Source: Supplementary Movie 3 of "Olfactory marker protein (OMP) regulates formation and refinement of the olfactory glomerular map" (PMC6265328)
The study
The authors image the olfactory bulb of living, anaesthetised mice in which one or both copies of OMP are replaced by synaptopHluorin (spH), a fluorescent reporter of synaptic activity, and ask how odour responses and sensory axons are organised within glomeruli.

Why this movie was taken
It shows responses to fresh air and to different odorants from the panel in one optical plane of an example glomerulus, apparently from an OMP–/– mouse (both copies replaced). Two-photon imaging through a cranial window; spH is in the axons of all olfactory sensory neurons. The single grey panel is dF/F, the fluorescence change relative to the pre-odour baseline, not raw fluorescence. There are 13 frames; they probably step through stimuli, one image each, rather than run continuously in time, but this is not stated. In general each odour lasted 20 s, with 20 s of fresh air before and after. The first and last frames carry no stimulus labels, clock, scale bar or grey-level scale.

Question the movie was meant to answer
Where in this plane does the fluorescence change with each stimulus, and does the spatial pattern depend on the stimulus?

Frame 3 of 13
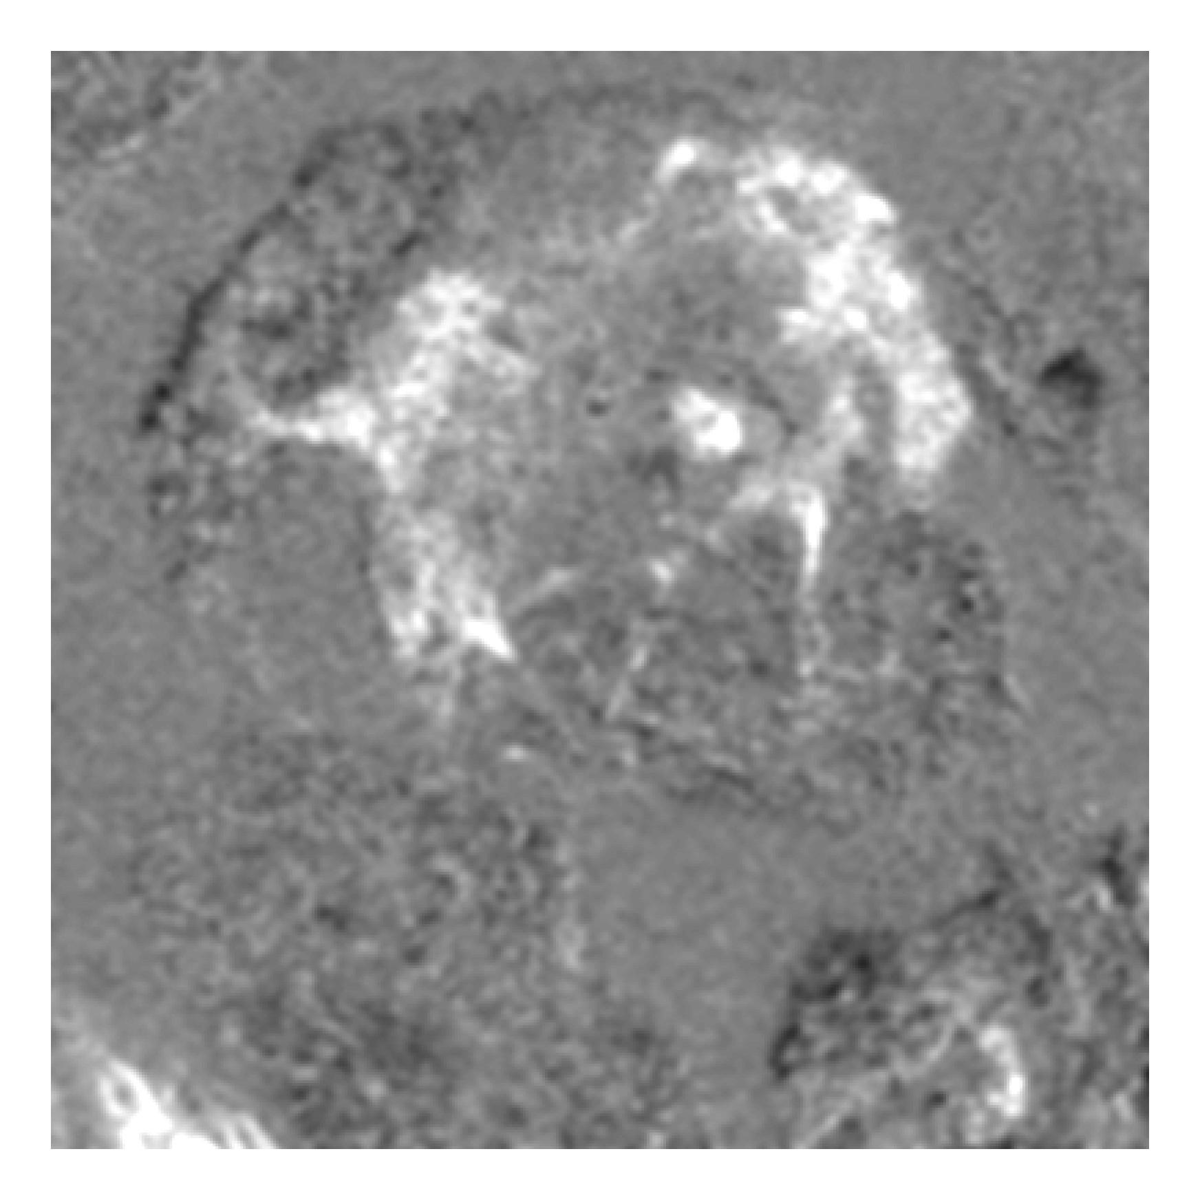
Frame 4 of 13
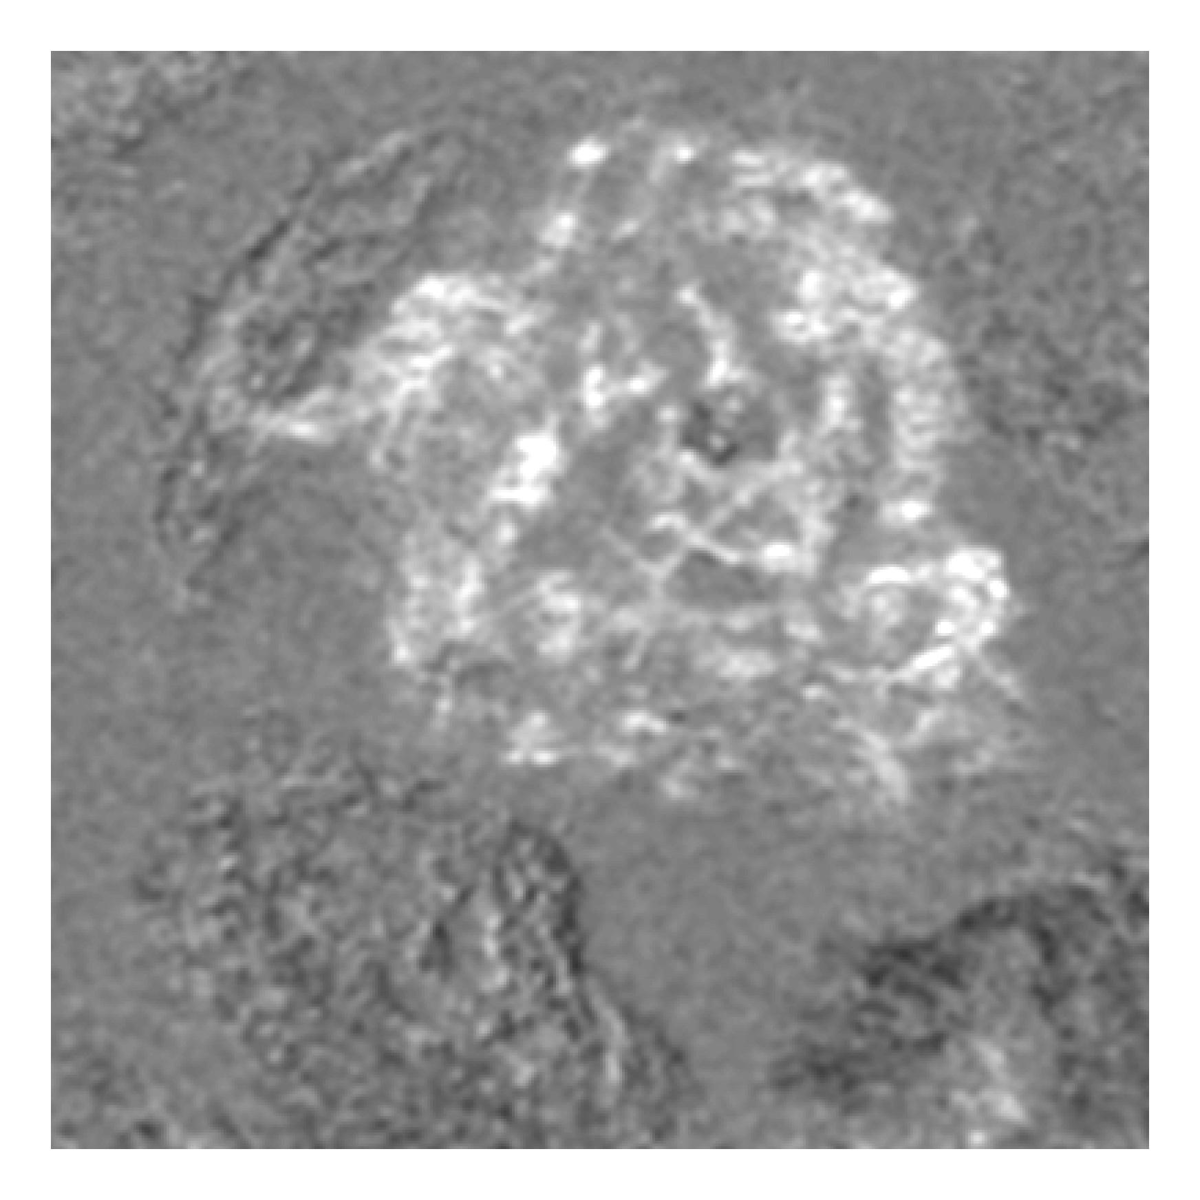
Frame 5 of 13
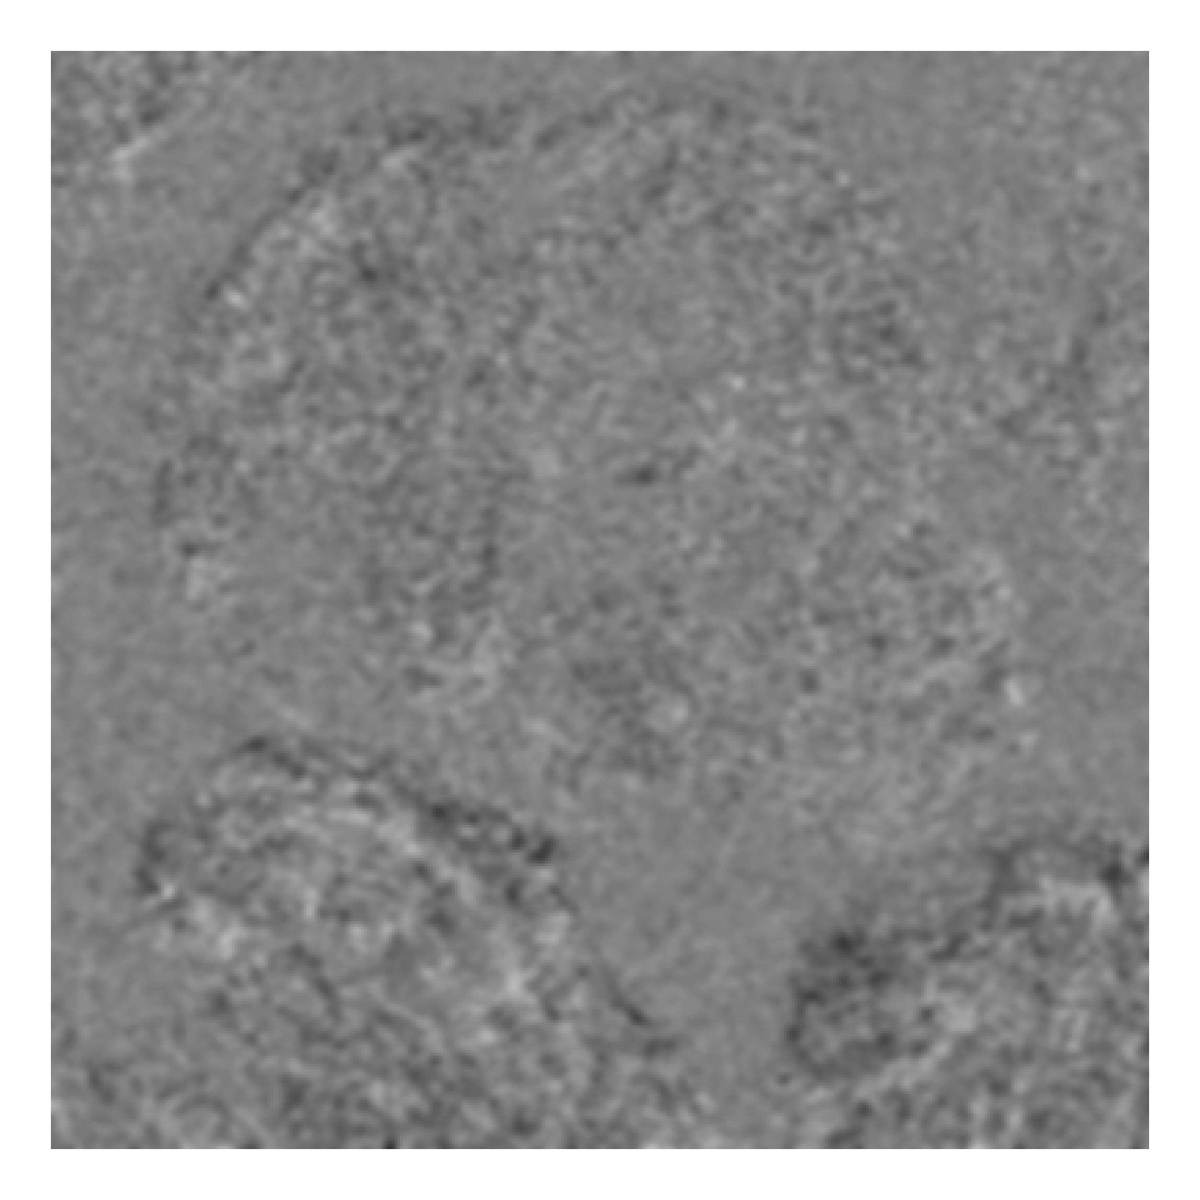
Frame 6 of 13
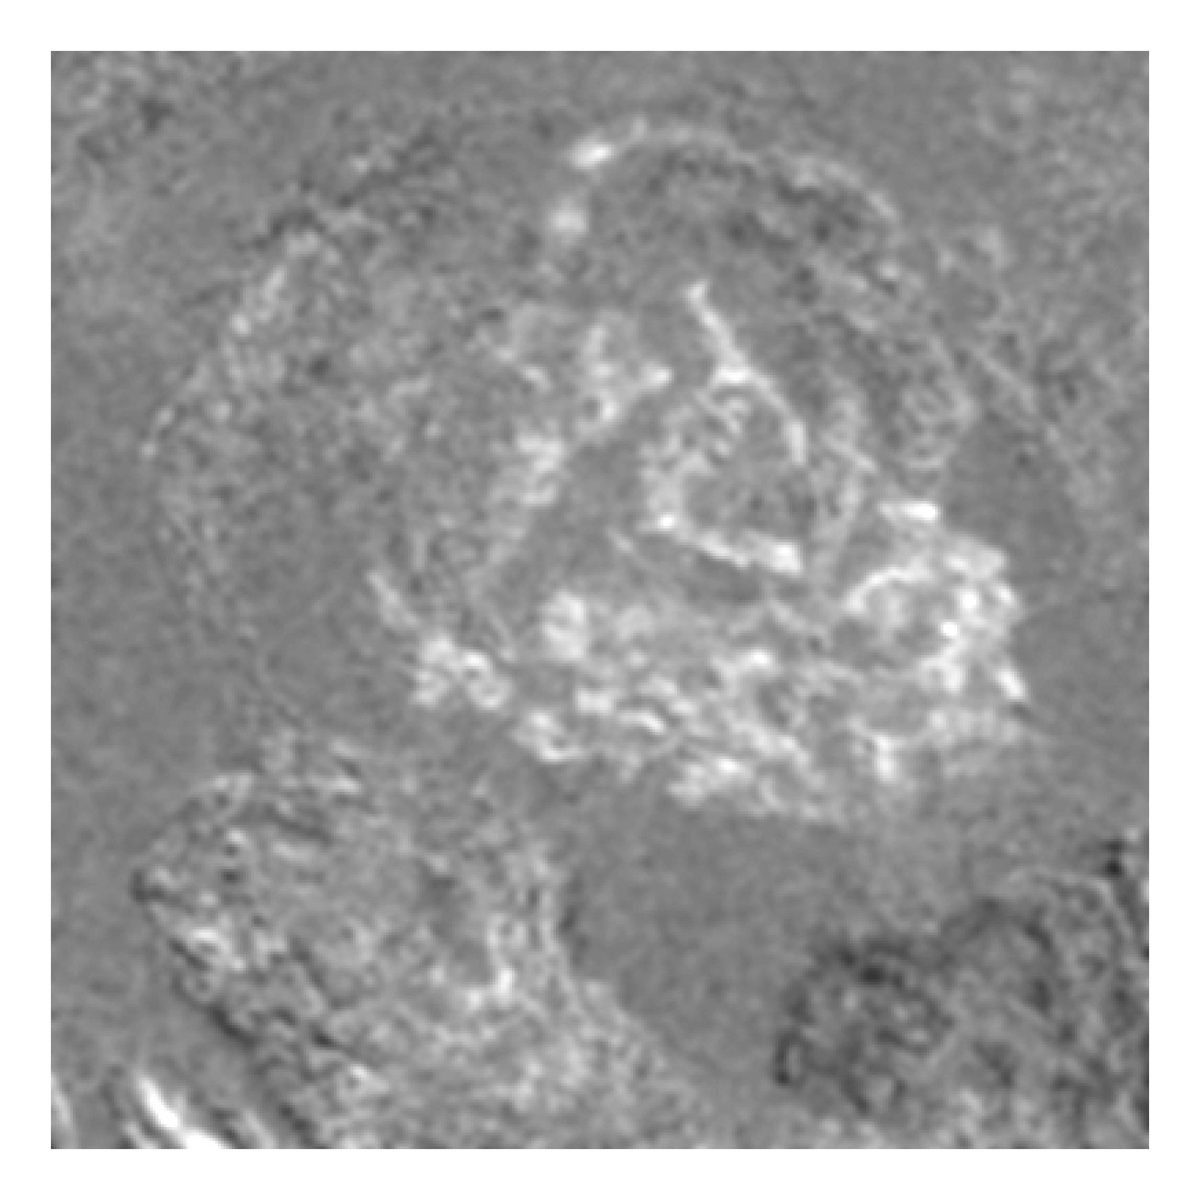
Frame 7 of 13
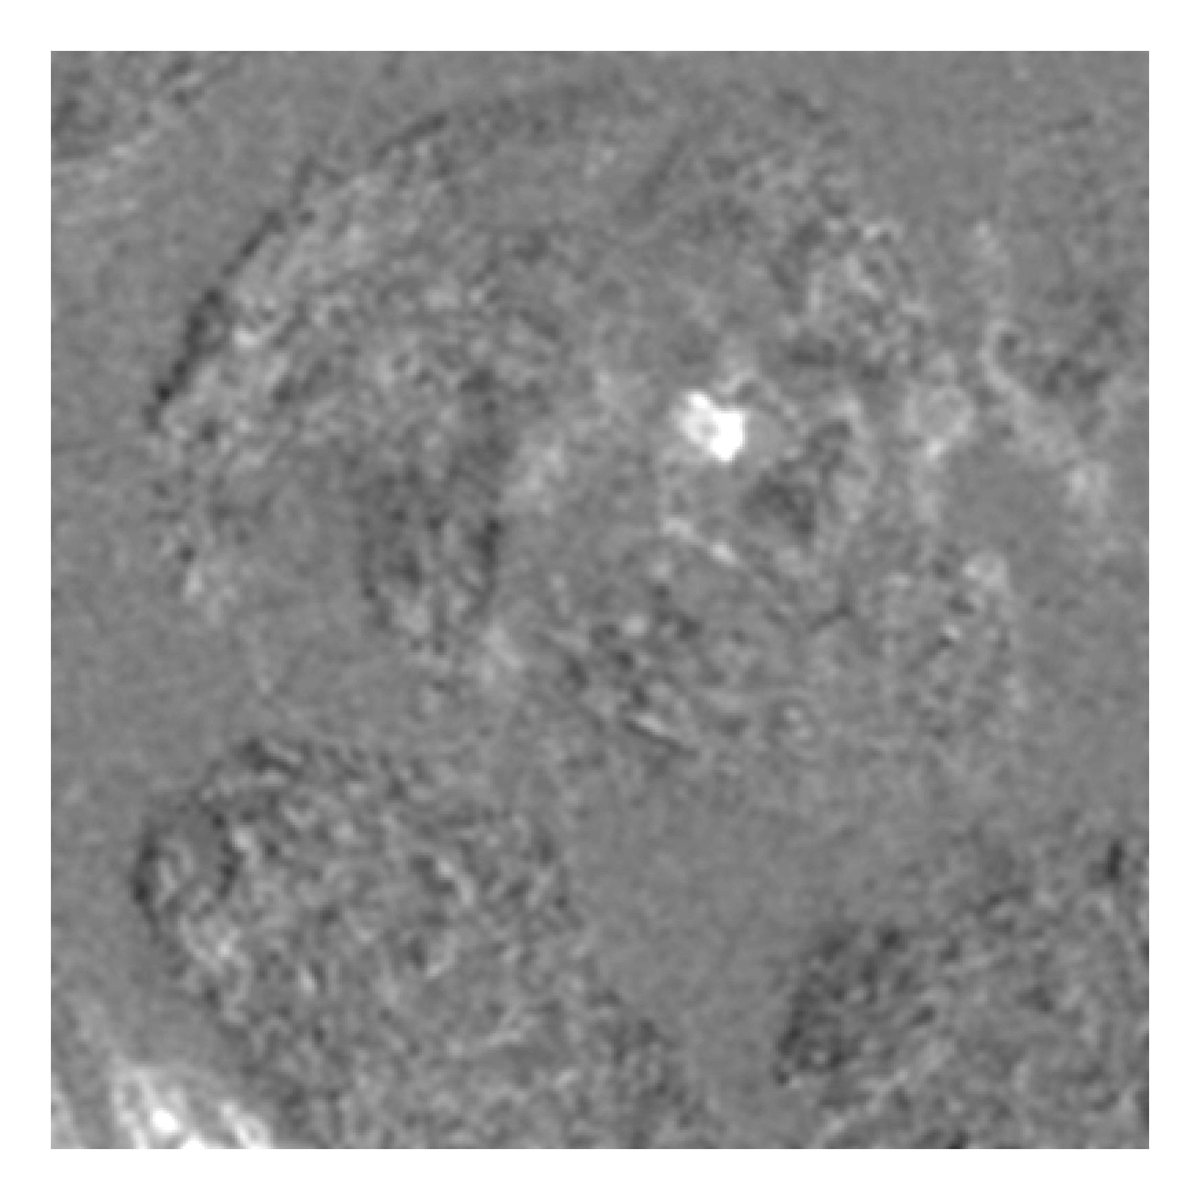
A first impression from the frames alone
Central cluster and a distant axon patch share a stimulus profile. Both respond in frames 3, 7, 10 and 11. Both are silent in frames 4 and 9, although other axons in the glomerulus respond strongly then. Normally axons with one receptor converge, so the cluster may be a few stray axons, or one terminal arbor, carrying the receptor of the distant patch. The match is seen in the frames. Shared receptor identity is inference, since two receptors with overlapping tuning would look the same. The match is qualitative: the patch stays bright in frame 12, when only a hook-shaped part of the cluster site is active.

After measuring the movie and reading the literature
Two nearby axon patches answer the same odours
In one mouse, apparently lacking OMP, a small spot inside one odour-processing unit answers the same odours as a separate patch about one unit away, as might happen if nerve fibres for one smell receptor had settled in both; the paper's own correlation map already shows this pair.

Sensory axons carrying one odorant receptor normally gather in one glomerulus per half-bulb map. The paper argues that without OMP this sorting is incomplete. The first reader noticed a small central spot and an edge patch that seem to answer the same odours.

First, what could not be tested: no receptor label, dose series, repeats or tracing between the sites is available. Shared receptor is therefore inference, and this is one pair in one glomerulus.

The observation holds. Both sites respond clearly in 5 of 13 images, and r over all 13 is 0.97. Of 134 other responsive tiles, none matches the patch above r=0.85. Both stay silent in frames 4 and 9 while other axons respond, which argues against scatter or a global effect.

Several measurements weaken it. In frame 6 the patch responds, with motion stripes, while the spot barely exceeds its surround. Local contrast lowers r to 0.90. In the eight frames not used to draw the regions, r is 0.89 raw but 0.39 by contrast. So the match rests on five strong shared responses, and clipping hides finer amplitude differences. Frame 12, by contrast, is a weaker response at both sites, not a mismatch.

The interpretation is partly supported. Two similarly tuned receptors remain possible. A few stray fibres or one arbor seems less likely: the paper's second plane shows two larger domains with this profile, and the z-stack suggests a column up to a superficial tuft. But the column connects only at lenient thresholds. The patch is about 80 µm away by the figure's scale bar, roughly one glomerular diameter, so not distant (inference).

The source paper already contains this. Fig. 2 is this glomerulus, and its 32-odour correlation map for cluster 3 lights the spot and the same lower-left patch. The text read does not name the patch, but it states the general result, shows other cases and supports mixing and local duplication with receptor-labelled axons. Local mistargeting and extra glomeruli are also known from BACE1 mutants and odour exposure.

Repeats are thin: Movie 4 shows no matching neighbour among the sites tested, and the OMP+/- control figure has no correlograms that could show absence.

Verdict: a real pattern, correctly seen, already plotted in the source figure and explained there as a class.

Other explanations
1. Two receptors with overlapping tuning (about 22%). For: tuning is the only evidence, many panel odours are esters, frame 6, weak match outside the five strong frames. Against: the 32-odour map in the paper and mostly low similarity between domains of one glomerulus in Fig. 2i. Not separable with these movies.
2. Optical, motion or display artefact (about 2%). Against: 0 of 134 other responsive tiles match, background 125-128 throughout, intervening glomerulus r=0.28, both sites silent in f4 and f9. Motion does stripe frame 6.
3. Global state or odour access (about 1%). Against: other domains follow other odours in the same frames; the paper argues the same.
4. Spot is one arbor or a few stray fibres (about 25%, a sub-claim independent of 1-3). For: continuity with the column is lost at stricter thresholds. Against: Fig. 2f plane II and the side-view column.

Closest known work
PMC6265328 (source; opened): same glomerulus, same pair plotted in Fig. 2e/f, same interpretation for the class; this pair is not described in the words read.
PMC3269394 (BACE1 knockout; opened at passages): labelled M72 axons reach ectopic glomeruli near the main one. Same kind of local mistargeting; different gene, no functional imaging in the passages read.
PMC3325210 (chronic odour exposure; opened at passages): supernumerary I7/M72 glomeruli within 700 µm of the largest; anatomical, not OMP.
PMC3632605 (OMP-null spH mice; opened at passages): more responding glomeruli and broader tuning; no duplicate result in the passages found.
PMC2645502 (heterogeneous necklace glomeruli; search summary only).
Left as new: only the numerical match and the suggestive column below a superficial tuft.

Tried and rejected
Scatter or background leak: flat background, intervening glomerulus unmatched. Circular region choice: positional region gives r=0.969, but excluding the frames used for drawing weakens the match to 0.89 raw and 0.39 contrast. Phase-correlation registration of the noisy dF/F frames gave meaningless shifts and was discarded; motion was judged by eye. Duplicate frames: none among the values printed (highest 0.76; last row cut off). Lower-right bright patch: r=0.28 with the patch. Movie 4: no matching neighbour among the sites tested. Local-peak trace through z: jumps about 14 px between z-frames 141 and 133, while slice-to-slice shift never exceeds 0.2 px, so the jump is not image drift. Movies 2, 5, 6, 7 not opened: two resting stacks, and per the supplement Movies 6-7 cover two odours. Fig. 2d bar positions do not obviously agree with the ethyl propionate label in Fig. 2c (by eye); unresolved.

